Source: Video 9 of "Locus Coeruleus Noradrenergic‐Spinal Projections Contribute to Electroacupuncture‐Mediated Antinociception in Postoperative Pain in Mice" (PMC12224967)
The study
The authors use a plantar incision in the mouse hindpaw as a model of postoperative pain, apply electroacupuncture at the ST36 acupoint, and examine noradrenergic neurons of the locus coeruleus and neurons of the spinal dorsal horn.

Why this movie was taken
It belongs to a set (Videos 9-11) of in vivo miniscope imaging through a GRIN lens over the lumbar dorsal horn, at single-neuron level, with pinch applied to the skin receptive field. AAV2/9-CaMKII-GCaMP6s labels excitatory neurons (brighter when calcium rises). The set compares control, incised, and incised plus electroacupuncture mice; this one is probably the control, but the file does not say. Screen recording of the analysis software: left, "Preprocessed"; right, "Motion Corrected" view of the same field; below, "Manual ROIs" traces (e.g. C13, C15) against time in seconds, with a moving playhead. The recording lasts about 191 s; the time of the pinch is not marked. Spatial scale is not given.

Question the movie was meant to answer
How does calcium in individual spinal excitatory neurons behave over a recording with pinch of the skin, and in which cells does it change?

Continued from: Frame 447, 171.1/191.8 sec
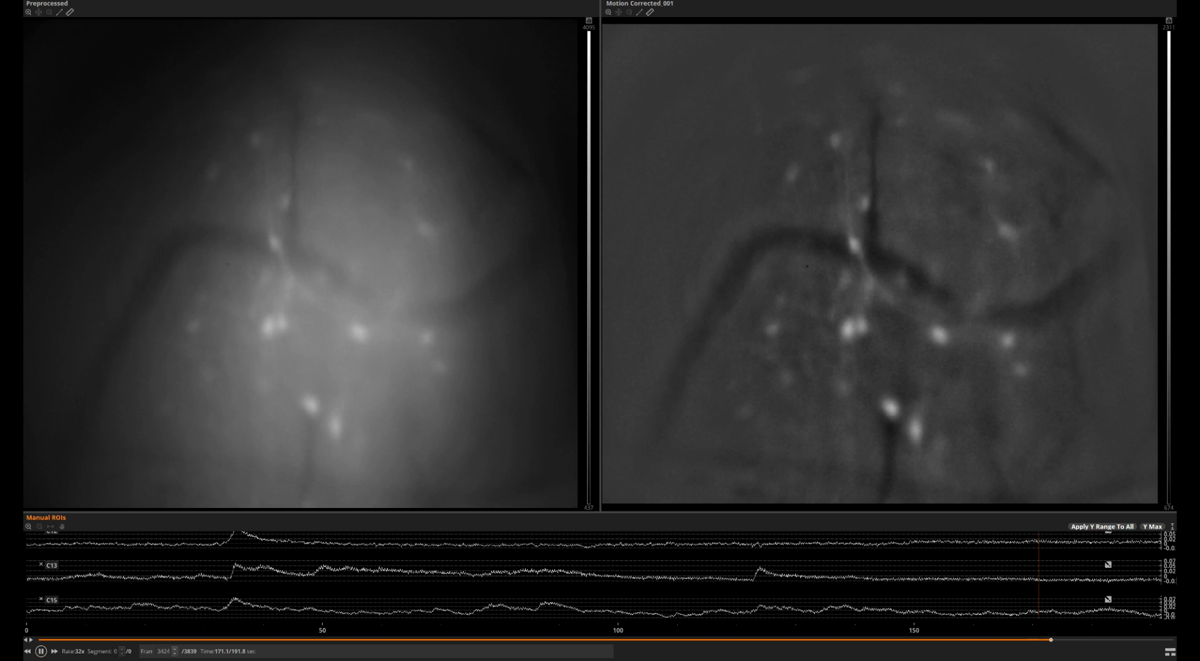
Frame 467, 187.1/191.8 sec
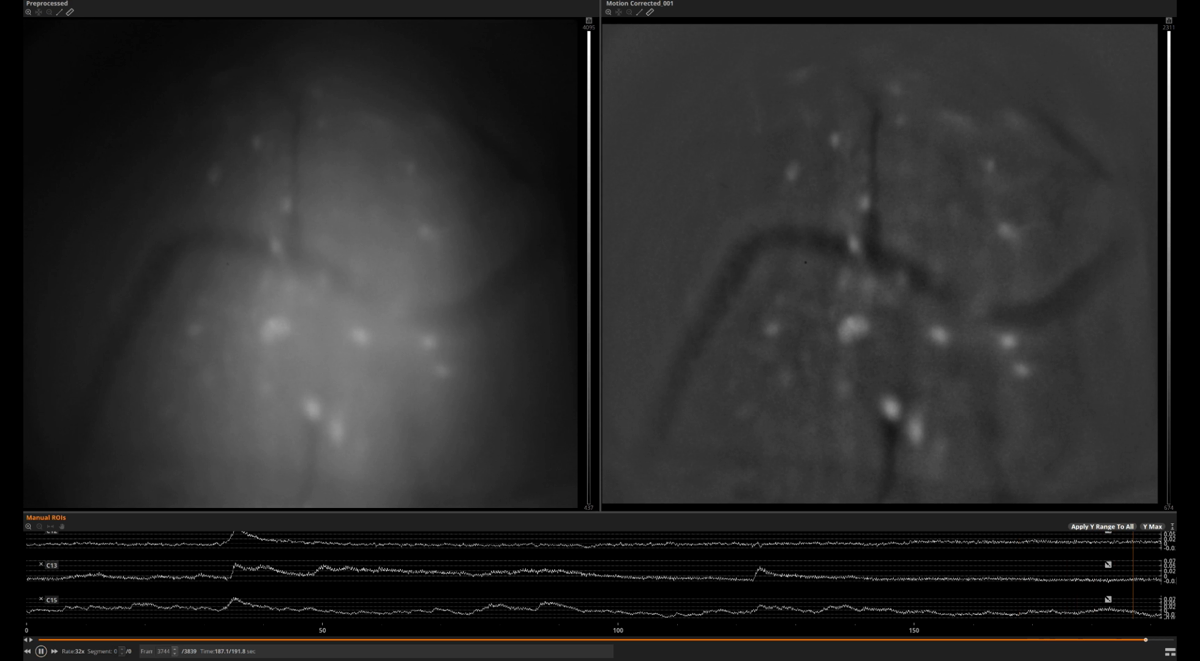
The sixth wave peaks early in this interval and the dorsal horn network then settles back to rest. Near 172 s the glow is at its height, the lowest of the six waves, and the upper lateral soma brightens along with its process; the two far lateral somata rise too. The glow holds for another step before falling, so it peaks more bluntly than before, which could mean weaker or less synchronous input. The upper lateral soma declines over roughly the next 10 s. It is probably the same cell recruited near 35, 64, 123 and 143 s, so it may have a low threshold or strong input from whatever drives these waves. C13 and the trace above it stay flat, while C15 makes only a low, slow rise near 183 s, after the wave, resembling its earlier independent rises.

The branched process below the vessel crossing softens, sharpens and softens again together with the close pair, supporting focus as a major cause of its coming and going. By 187.1 s it is nearly lost, and the crossing soma is dimmer. Even the two lower somata have softened, so focus may account for part of this final dimming. No stimulus is marked, so a weak touch and spontaneous drive remain possible alongside a pinch.

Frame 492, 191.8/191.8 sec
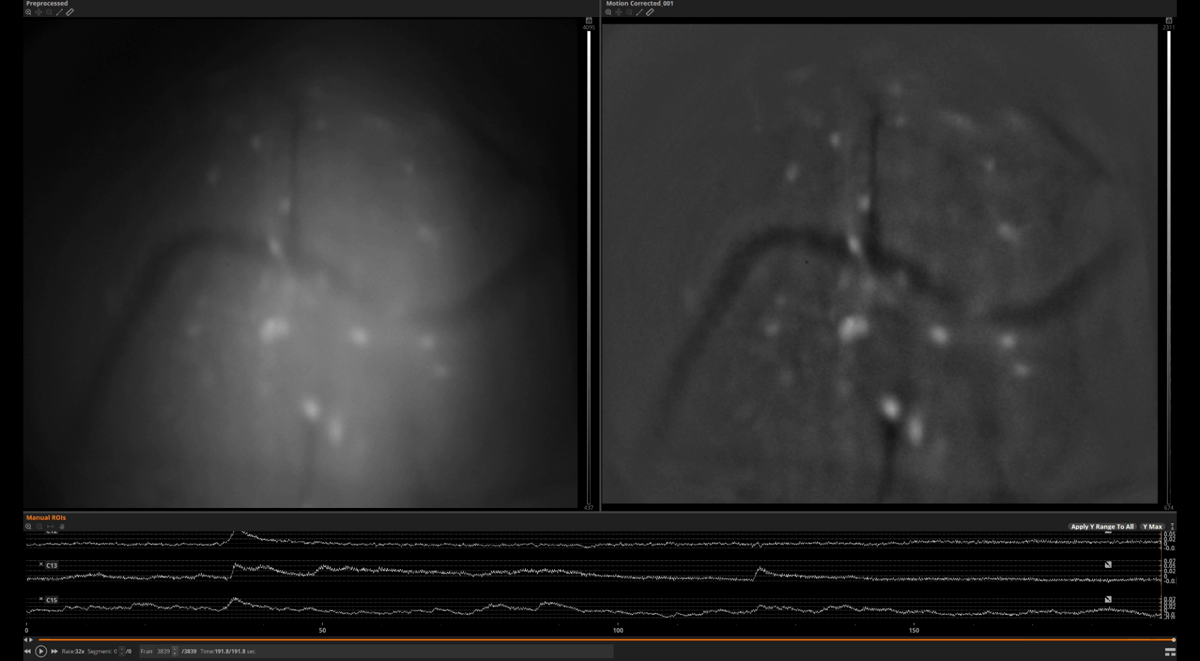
The dorsal horn network ends the recording at rest, with no further shared wave. C13 and the trace above it stay flat, C15 slides back down after its rise near 183 s, and the neuropil glow holds at its resting level. The upper lateral soma shows no renewed recruitment. The close pair separates briefly early on and then blends again, which is focus.

The soma beside the vessel crossing brightens modestly and shows a short process toward the row below, staying clear to the end while the pair remains blended. Weak firing of its own is therefore possible, although a tilt of the cord could sharpen one cell and not the other.

Across the recording, then, the excitatory neurons respond in six brief waves as overlapping ensembles, the first four about 30 s apart. C13 keeps prolonged activity only after the first, and the trace above it joins only the first. The last two waves decline in turn after the strong fourth. Repeated pinches are the simplest reading, with skin contact, drive or inhibition changing who responds, but without marked pinches I cannot prove which waves were evoked.

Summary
Excitatory neurons of the lumbar dorsal horn receive skin input, amplify it through local connections and are restrained by inhibitory neurons and descending fibres (known from other work). GCaMP6s reports their bursts of firing as calcium rises. The network was quiet until about 34 s, then produced six shared waves, starting near 34, 64, 94, 123, 142 and 171 s. In each, the neuropil glow rose within a few seconds and most of it had decayed about 5 s after the peak. The first wave was the only one strong in the band on the close-pair side of the straight vessel; the others lay mainly lateral to it. The fourth gave the largest glow and the sixth the smallest. C13, C15 and the trace above them rose in the first wave. C13 then stayed raised in renewed bouts until about 100 s. In the fourth wave C13 rose with a fast fall and a tail to about 142 s, C15 rose moderately and the top trace stayed flat. The second, third, fifth and sixth waves missed all three. Between waves, single cells were active by themselves, notably C15 and the soma beside the vessel crossing.

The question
The movie answers this partly. Calcium in individual neurons stays low, with small independent fluctuations, interrupted by brief shared waves in overlapping groups of cells. The clearest responders are C13 (35.2 and 123.1-126.3 s), the trace above it (35.2 s only), C15 (35.2 s, less at 124 s), the upper lateral soma (35.2, 67.2, 123.1, 143.9 and about 172 s), the small soma near the far end of the straight vessel (first five waves) and somata in the row below the crossing. The two lower somata show no consistent wave response. C15 matches the small soma beside the close pair; C13 and the top trace match faint patches without a clear soma. The movie's title card says the transients are induced by pinch, and the roughly 30 s spacing of most waves, seen also in the incised mouse's recording, suggests repeated pinches. No pinch is marked, however, so evoked and spontaneous activity cannot be fully separated, and one recording cannot show an effect of incision or electroacupuncture.

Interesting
1. C13 outlasts the first wave by about a minute but not the fourth, although the fourth wave has the larger field-wide glow. A weaker overall volley is therefore an unlikely reason; afterdischarge may depend on which skin or afferents are driven, or inhibition may have grown. I am confident of the difference, not of its cause. Repeated, force-measured pinches, with and without blocking local inhibition or noradrenergic receptors, would test this.

2. The upper lateral soma is very faint at 6.4 s, joins five of the six waves and remains visible between them, even when C13 is silent; it hardly responds to the third. It may have a low threshold, broad input or slow calcium clearance. I am fairly confident of its recruitment. Graded touch and pinch at several skin sites, then identifying the cell type, would separate these ideas.

3. The waves share a rhythm but not a membership: the first is strong on the close-pair side of the straight vessel, the later ones are mainly lateral, and the fifth comes after only 19 s. Different pinch sites along a somatotopic map could do this, or the off-beat wave could be spontaneous. I am confident of the timing and the shift, less of the cause. Recording pinch time and place alongside the calcium would settle it.

